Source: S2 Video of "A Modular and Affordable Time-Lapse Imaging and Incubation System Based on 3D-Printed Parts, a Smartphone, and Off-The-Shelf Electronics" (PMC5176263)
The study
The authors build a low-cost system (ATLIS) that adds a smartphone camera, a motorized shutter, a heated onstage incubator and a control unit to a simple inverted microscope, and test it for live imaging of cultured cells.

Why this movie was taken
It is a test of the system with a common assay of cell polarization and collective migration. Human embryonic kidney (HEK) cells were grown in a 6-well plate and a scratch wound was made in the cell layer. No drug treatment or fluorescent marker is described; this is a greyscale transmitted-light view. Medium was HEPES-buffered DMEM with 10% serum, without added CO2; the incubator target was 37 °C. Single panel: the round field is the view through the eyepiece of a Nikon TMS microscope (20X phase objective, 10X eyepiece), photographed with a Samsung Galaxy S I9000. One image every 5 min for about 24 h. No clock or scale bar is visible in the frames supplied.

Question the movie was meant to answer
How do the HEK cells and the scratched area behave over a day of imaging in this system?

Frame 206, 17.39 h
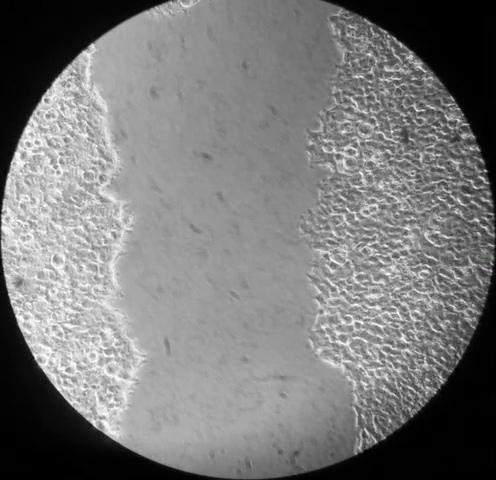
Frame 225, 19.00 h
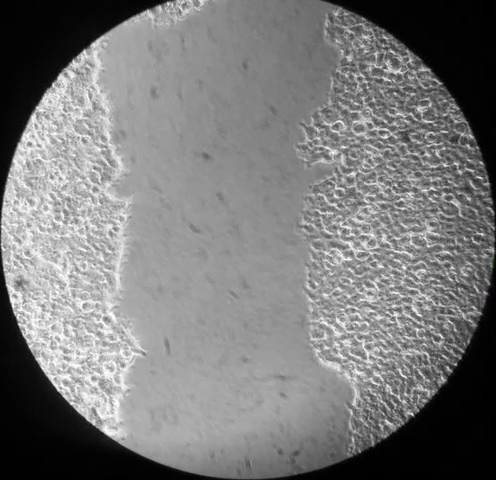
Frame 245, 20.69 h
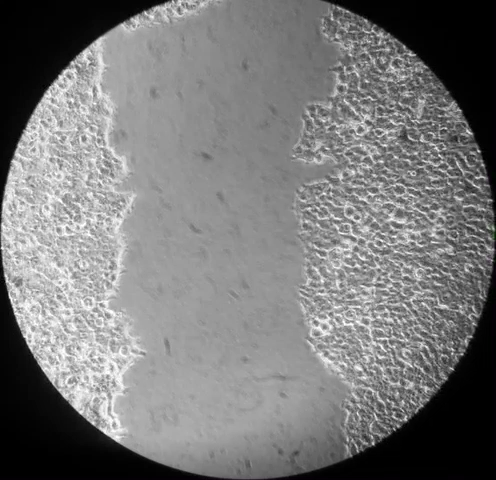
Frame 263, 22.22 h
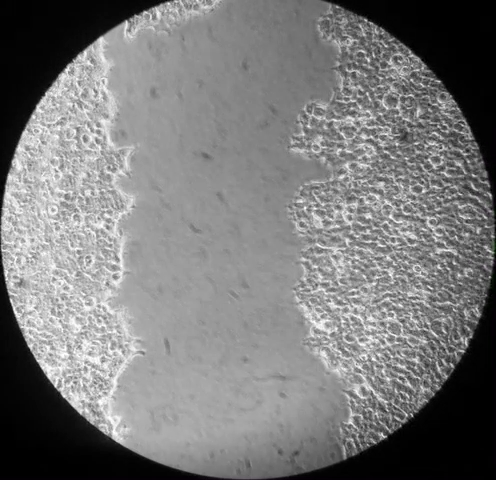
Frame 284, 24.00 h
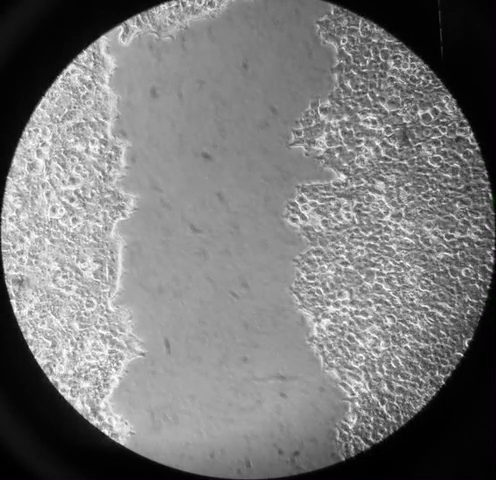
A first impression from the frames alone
A lagging notch tears into a cleft whose base then holds still for about 5 h while both flanks move on. Seen: the notch deepens between about 17.8 and 18.7 h, apparently through a smooth patch behind a thin strand. The base then stays within about half a cell diameter, and only late on does its inner corner sharpen. Known: in cohesive sheets, concave edges often catch up. Inference: this looks like a failure that stops at once. The slow cells at the base may be firmly stuck to the plastic or strongly joined behind, so the crack tip blunts instead of running inward. A large round cell that lost its outline just before the tear may have been the weak point. Arrested tearing in a free-edge HEK sheet would show where traction exceeds cohesion.

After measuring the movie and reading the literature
A stalled notch deepens as its sides advance
In one scratched layer of human kidney cells, one inlet in the advancing edge became deep almost entirely because the cells on either side kept moving, with one small sudden step that may be a single cell letting go or a tiny tear; the movie cannot tell which.

First, the limits. This is one notch in the paper's only scratch movie. Tests of cause (junction and adhesion labels, traction, ablation) cannot be run. The motion test intended to separate a tear from a retracting cell proved only partly discriminating.

What is seen is solid. The inner end of the inlet had stalled by about 14.8 h at x = 332 while both flanks kept advancing. It crept forward 6 px, lost those 6 px between 18.40 and 18.57 h, and stayed between 328 and 335 to the end. Depth rose from 16 to 45 px with the base 1 px from where it began. The inlet is deep because its sides moved on; even from 17.4 h the base gives only a sixth of the deepening. So the claim that the notch tore into a cleft is not supported for most of its depth.

The step itself is real and unusual here. Of 6 notches on the two margins, only this one retreated 6 px within 3 frames; the others reached 2-3 px. A strand comes free at about frames 219-222, and a smooth patch beside it gives way to a compact bright body. The patch is brighter than plastic, so it was probably cell rather than hole, but it dims toward plastic level first, and phase halo prevents certainty. I favour one flattened cell or lamella letting go (about 60%); a tiny parting of junctions remains possible (about 25%).

Three of 3 patches behind the base moved toward the wound during the step. I first took this as strong evidence against tearing. In S1 Video, however, where bridges visibly rupture, the backing failed to recede at one site (0 of 3) and receded at the other (2 of 2). The test can miss a rupture, so it only weakly favours retraction.

The later stillness is not special. The base wandered 7 px over the last 5 h, within the 3-10 px of the other five notches, while the right front slowed from 5-8.5 to below 1 px/h. The notch's own flanks nearly stopped after 21.5 h. Stuck cells or a blunted crack tip are untested and not needed.

A caution: frames 210-211 change unusually across both sheets with steady focus, so the round cell's loss of outline may look more sudden than it was.

Fig 5b outlines the notch at 24 h, a shallow dent at 16 h, without comment. The nearest paper opened, PMC10008632, describes spanning cells tearing off and the hole then steadying; others cover edge curvature, holes and leader territories. What is left is a single unlabelled HEK example.

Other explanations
(1) A small tear through cell contacts that stops (about 25% for some junction parting as the main cause of the 6 px step). For: 1 of 6 notches with a fast step, strand coming free, slight flank separation, S1 control not excluding it. Against: it did not make the notch, since the base had stalled about 4 h before and the base contributed at most 16% of later depth. A firmly stuck, blunted crack tip is untested and not needed for the late stillness. (2) Death or division of the large round cell as the sole cause (about 9%): it loses its outline at 210-211, but about 8 frames separate this from the base step, and those frames may span longer gaps; n = 1. (3) Debris or plastic defect pinning the base (about 4%): no distinct feature at (331,172) in early bare frames, faint spots about 10 px away. Surface chemistry is invisible here. (4) Segmentation, drift or focus artefact (about 2%): checks argue against.

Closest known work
Nearest: PMC10008632 (opened, passages): holes opened by cell contraction in smooth-muscle sheets; cells spanning the hole tear off and the hole width then stabilises. Same: a spanning cell lets go and the opening steadies. Differs: interior holes, much larger and faster, highly contractile cells, modelled as fracture. PMC10482382 (opened, passages): MDCK convex edges crawl, concave edges bear actin cables. Same: edge shape sets how it moves. Differs: concave edges are pulled forward, not stalled. PMC6110746 (opened, passages): leader territories limited by force transmission in MDCK and HaCaT, giving uneven fronts. Differs: no notch arrest. PMC13469578 (opened, passages): model of spontaneous holes, transient or persistent. PMC12527913 and PMC4510701: abstracts only. Left as new: one unlabelled HEK example at a scratch margin, n = 1. No HEK paper on an arrested cleft was found in the searches made.

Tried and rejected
Backing motion as proof against a tear: withdrawn as decisive after the S1 control (0 of 3 patches recede at one rupture, 2 of 2 at the other). Patch tracking has weak spots: lowest match 0.61, bare plastic read up to -1.5 px in y over frames 244-270, forward-back error up to 1.9 px. Dense optical flow: set aside, a bare point drifted about 5 px. Row-wise retreat count: not used to rank the step, overhang jumps; replaced by the notch census. The earlier statement that the left margin shows no comparable cleft is narrowed: the 4 left notches are 12-17.5 px deep at frame 284 against 45 px, and one (y 229) retreated 9 px over frames 222-284, slowly. Fixed-box cleft area: uninformative. Debris, drift and focus checked.

